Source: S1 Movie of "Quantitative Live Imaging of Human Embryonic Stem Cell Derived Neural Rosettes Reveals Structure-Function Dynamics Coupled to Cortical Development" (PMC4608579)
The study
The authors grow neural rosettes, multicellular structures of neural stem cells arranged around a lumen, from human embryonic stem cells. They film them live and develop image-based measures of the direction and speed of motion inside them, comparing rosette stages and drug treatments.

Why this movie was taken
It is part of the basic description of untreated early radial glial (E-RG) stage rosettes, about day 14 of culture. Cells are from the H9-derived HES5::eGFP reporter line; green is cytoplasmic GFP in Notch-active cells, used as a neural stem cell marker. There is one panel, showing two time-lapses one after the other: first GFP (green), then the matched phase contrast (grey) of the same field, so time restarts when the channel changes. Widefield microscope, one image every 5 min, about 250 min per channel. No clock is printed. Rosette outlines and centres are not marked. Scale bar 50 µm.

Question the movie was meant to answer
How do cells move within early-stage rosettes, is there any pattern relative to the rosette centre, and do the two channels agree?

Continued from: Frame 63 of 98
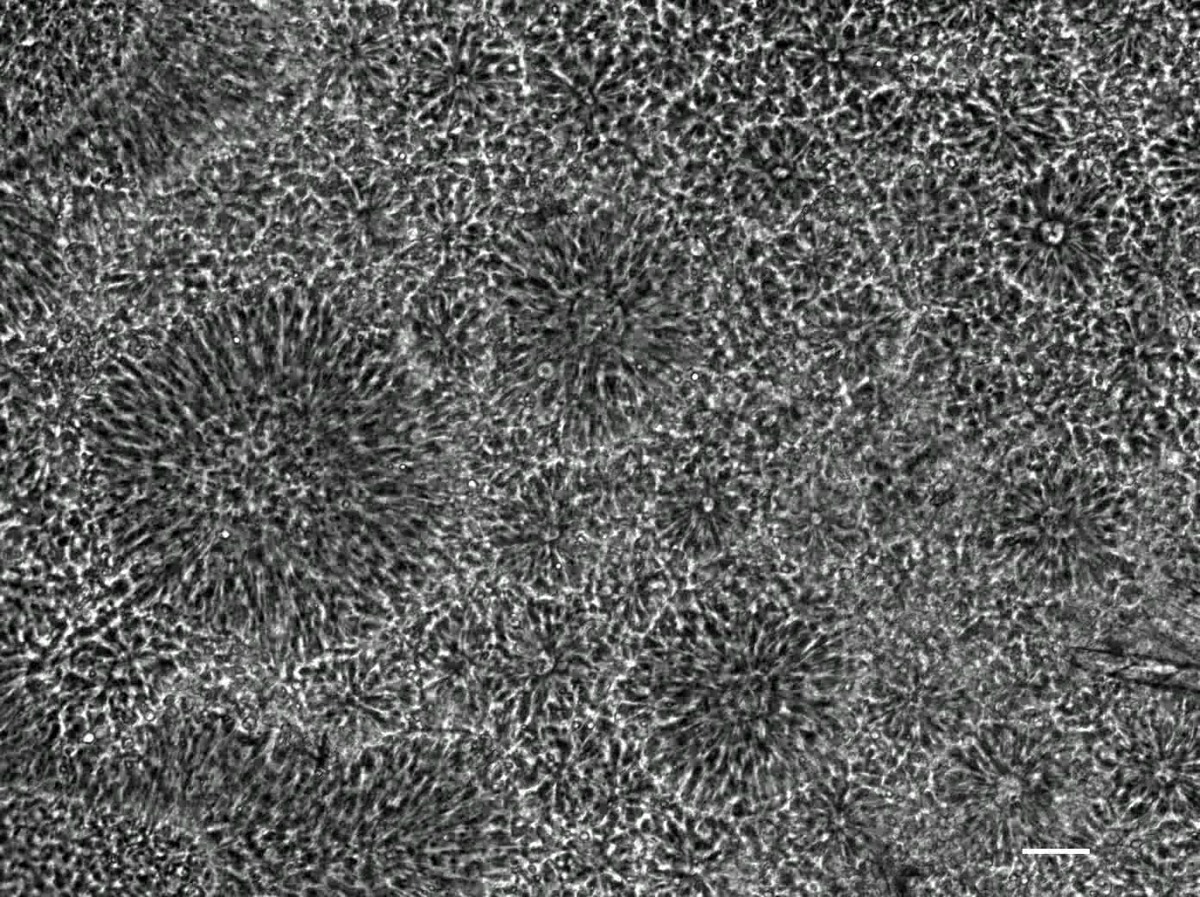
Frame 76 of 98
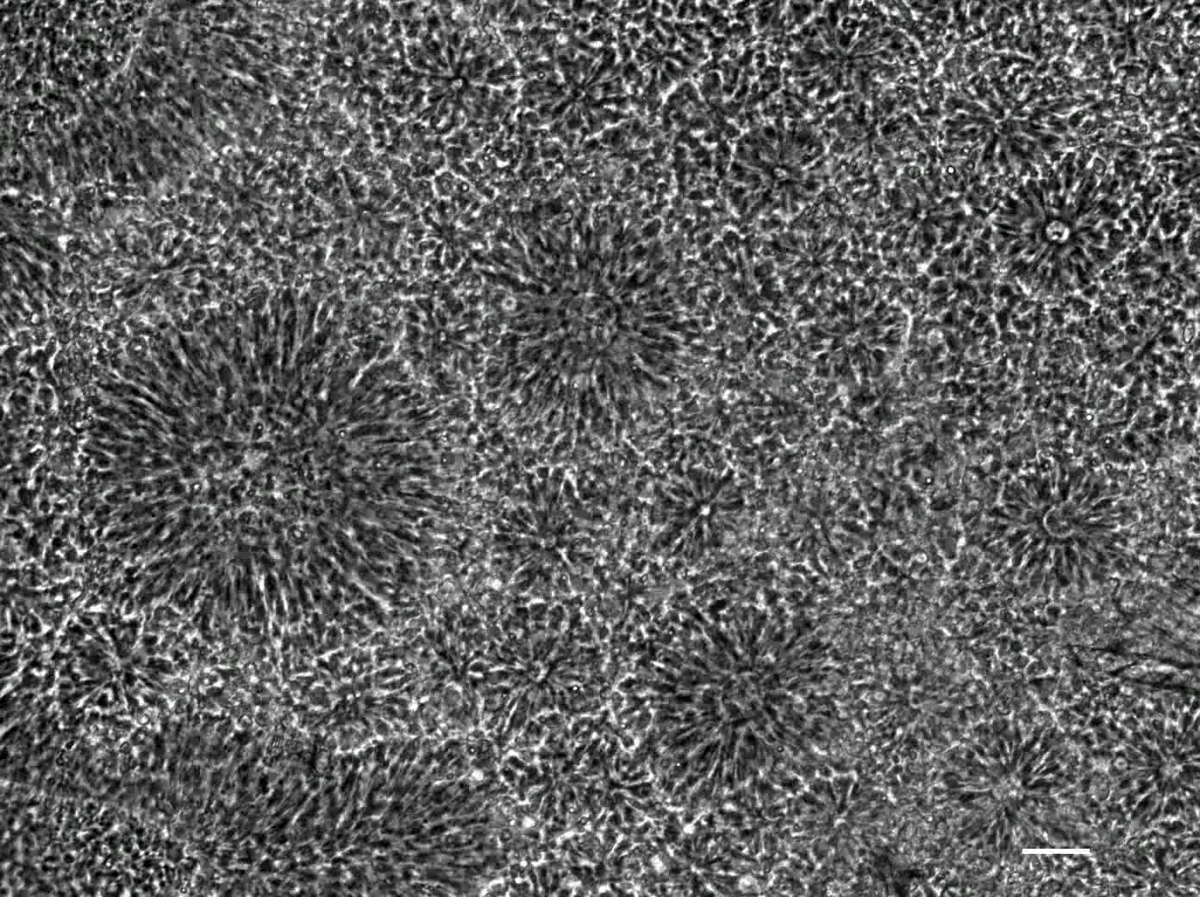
The stem cells keep changing position along their radial axes while each rosette's apical focus stays fixed. Over these 65 minutes the large rosette and its neighbours hold their centres, but their spokes are redrawn, and by the end the large rosette's outer profiles look longer and more slender. Cell bodies leaving or entering that zone could do this, as could a focus shift; neither gives a readable inward or outward bias.

The ring at the centre of one small rosette persists throughout at about 15 µm. Mitotic rounding in neural progenitors usually ends within about an hour, so a small lumen bordered by apical ends is now more likely than one dividing cell. At the other rosette on the same side, the blurred curved outline returns within about half an hour and becomes a nearly complete ring roughly 20 µm across, which also suits a lumen edge passing in and out of focus.

In the neighbouring rosette, the earlier rounded body is no longer evident, while another appears near the rim by midway and remains. It shows no division there, so a dying or overlying cell is plausible.

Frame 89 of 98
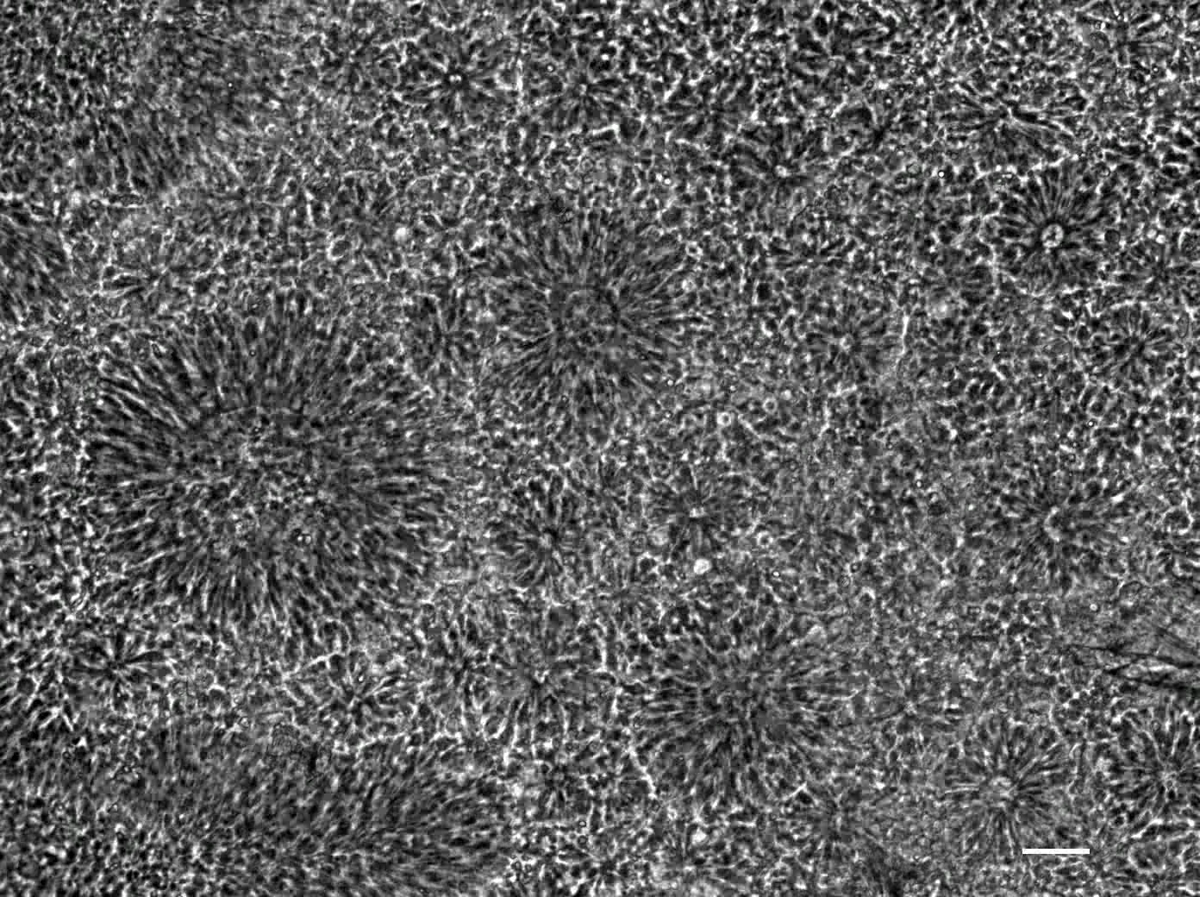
The stem cells continue to reshuffle around fixed apical foci, and the structures at two of those foci last. At the small rosette with the central ring, the ring persists for another 65 minutes at nearly the same size, strengthening the case for a small lumen bordered by apical ends. At the other rosette on that side, the curved outline stays at the centre but narrows from a nearly full ring to an arc along one side. A lumen whose edge lies partly out of focus, or one changing shape, could each explain this.

Between the rosettes, rounded cells have become more prominent. One appears about 20 minutes in, roughly 40 µm from a small rosette's centre, and stays nearly in place without visibly dividing. It is probably a detached or dying cell, though a mitosis away from the lumen cannot be excluded.

The large rosette's spokes are redrawn again within a stable rim. Phase contrast thus still agrees with GFP on anchored rosettes and internal rearrangement, but by eye phase gives no net radial direction.

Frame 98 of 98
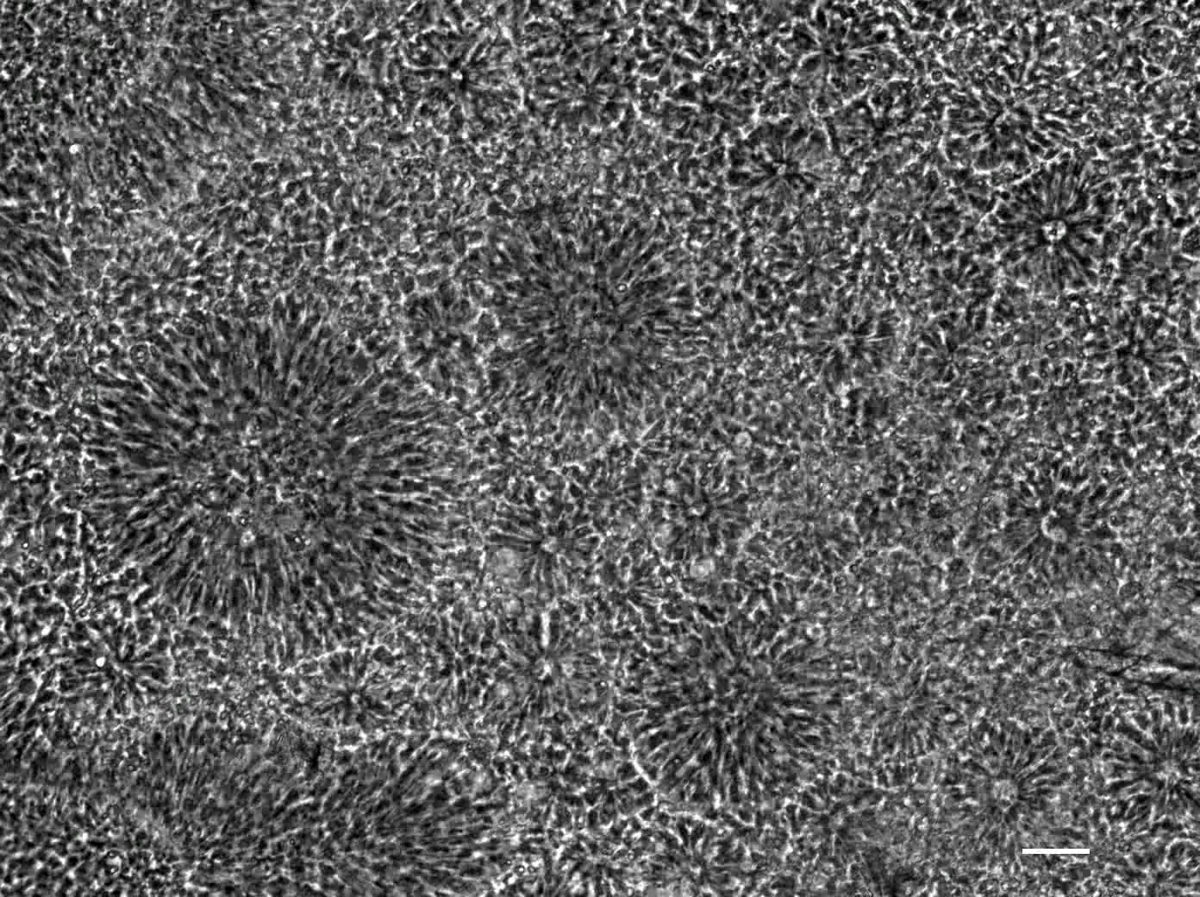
The stem cells keep reshuffling within anchored rosettes to the end: over these 45 minutes the large rosette's rim and centre hold while its spokes are redrawn. The apical foci stay put, and so do the structures there. The long-lasting ring is still about 15 µm across in the last frame, although its interior is speckled and its outline varies in sharpness, and the arc at the other rosette also remains. Structures that keep their place and size for about four hours are more like small lumens bordered by apical ends than rounded mitotic cells, though focus limits how well their shape can be read.

The rounded cell beside a small rosette has now stayed for about 90 minutes, then turns duller and granular without visible daughters. That favours a dying or detached cell over mitosis. A similar granular body becomes clear nearby.

Across about four hours per channel, both show stable rosettes with internal rearrangement, and the apical divisions seen in GFP support interkinetic nuclear movement as its cause. By eye, phase profiles are too crowded to show a net radial direction or speed, so agreement in direction rests on measured displacement and not on following single cells.

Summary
Human neural stem cells form rosettes in which elongated cells align around shared apical centres. In other neural epithelia, nuclei travel along this axis with the cell cycle and divide at the lumen (PMC7538155).

Over 240 minutes of GFP, the centre and rim of the large, roughly 300 µm rosette stayed within a few micrometres while its radial spokes were repeatedly redrawn. At least three cells divided near apical centres: two in small rosettes (about 15 to 20 and 50 minutes) and one in the large rosette (about 170 minutes). One slid about 13 µm inward before rounding, and daughters moved back outward. In the neighbouring rosette, one bright stretch moved about 30 µm outward over two hours while another moved inward. Bright cells between rosettes changed shape without an evident axis, and one or two cells probably fragmented by apoptosis from about 145 minutes. Local brightness changes fit moving cytoplasm or focus better than Notch switching.

The restarted 240-minute phase series showed the same anchored rosettes and internal rearrangement. A small rosette held a central ring about 15 µm across throughout. A rounded cell between rosettes persisted from about 150 minutes and turned granular without visible division. Interkinetic nuclear movement probably explains the reshuffling; nuclei themselves are unlabelled.

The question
The movie largely answers it. Cells rearrange within rosettes whose centres stay fixed, and they move mainly along the radius. From image to image, mean-square radial displacement is about two to three times tangential in the three largest rosettes in GFP, and about 1.8 to 2.4 times in phase, against roughly 1.0 to 1.4 in tissue between them. In the large rosette this preference is weak within 45 µm of the centre (about 1.2) and strongest about 75 to 105 µm out (4.0 in GFP, 3.0 in phase). Radial texture can itself bias such estimates. Motion shared by both channels, which should exclude independent image noise, is still about three times more radial in the large rosette and nearly twice in the lower one, but shows no clear preference in the neighbour.

There is no convincing net inward or outward bias: average radial drift is about 0.01 to 0.03 µm per minute outward, similar in size to drifts between rosettes. Individual travel was about 0.3 to 0.5 µm per minute in both directions.

The channels agree on rosette positions, radial architecture and radial preference. Their displacement maps also match in time, weakly (correlation 0.13 to 0.21 in the three rosettes at matching times, below 0.1 when offset by 5 minutes or more). Single divisions clear in GFP are faint or invisible in phase.

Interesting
1. A small rosette's central ring keeps its place and size for four hours (phase frames 50 to 98), and another holds a ring or arc of about 20 µm that goes in and out of sharpness. Stable small lumens are the likely reading. Confidence is moderate. Confocal stacks with live membrane and ZO-1 reporters would test it.

2. The rosette with that ring lies in GFP-dim tissue yet is sharply radial and contains a dividing cell, so epithelial order may not require high HES5 reporter activity. I am confident of the mismatch, less so of its meaning, because depth and stable GFP confuse brightness. HES5 transcript and PAX6 staining, or a destabilised reporter, would help.

3. In the two small-rosette divisions (GFP frames 3 to 8 and 7 to 16), one daughter stayed near the centre while the other moved outward. The daughters may leave the apical surface at different times, or division may have been oriented along the radius. Confidence is low with two cases; spindle and fate reporters would tell.

4. Suspected dying cells appear beside or between rosettes (GFP from about 145 minutes; phase frames 80 to 98), while nearby rosettes stay intact. Death or extrusion may remove cells that lose apical attachment. Confidence is low. A live caspase reporter with membrane and nuclear labels would separate death, extrusion and non-apical mitosis.

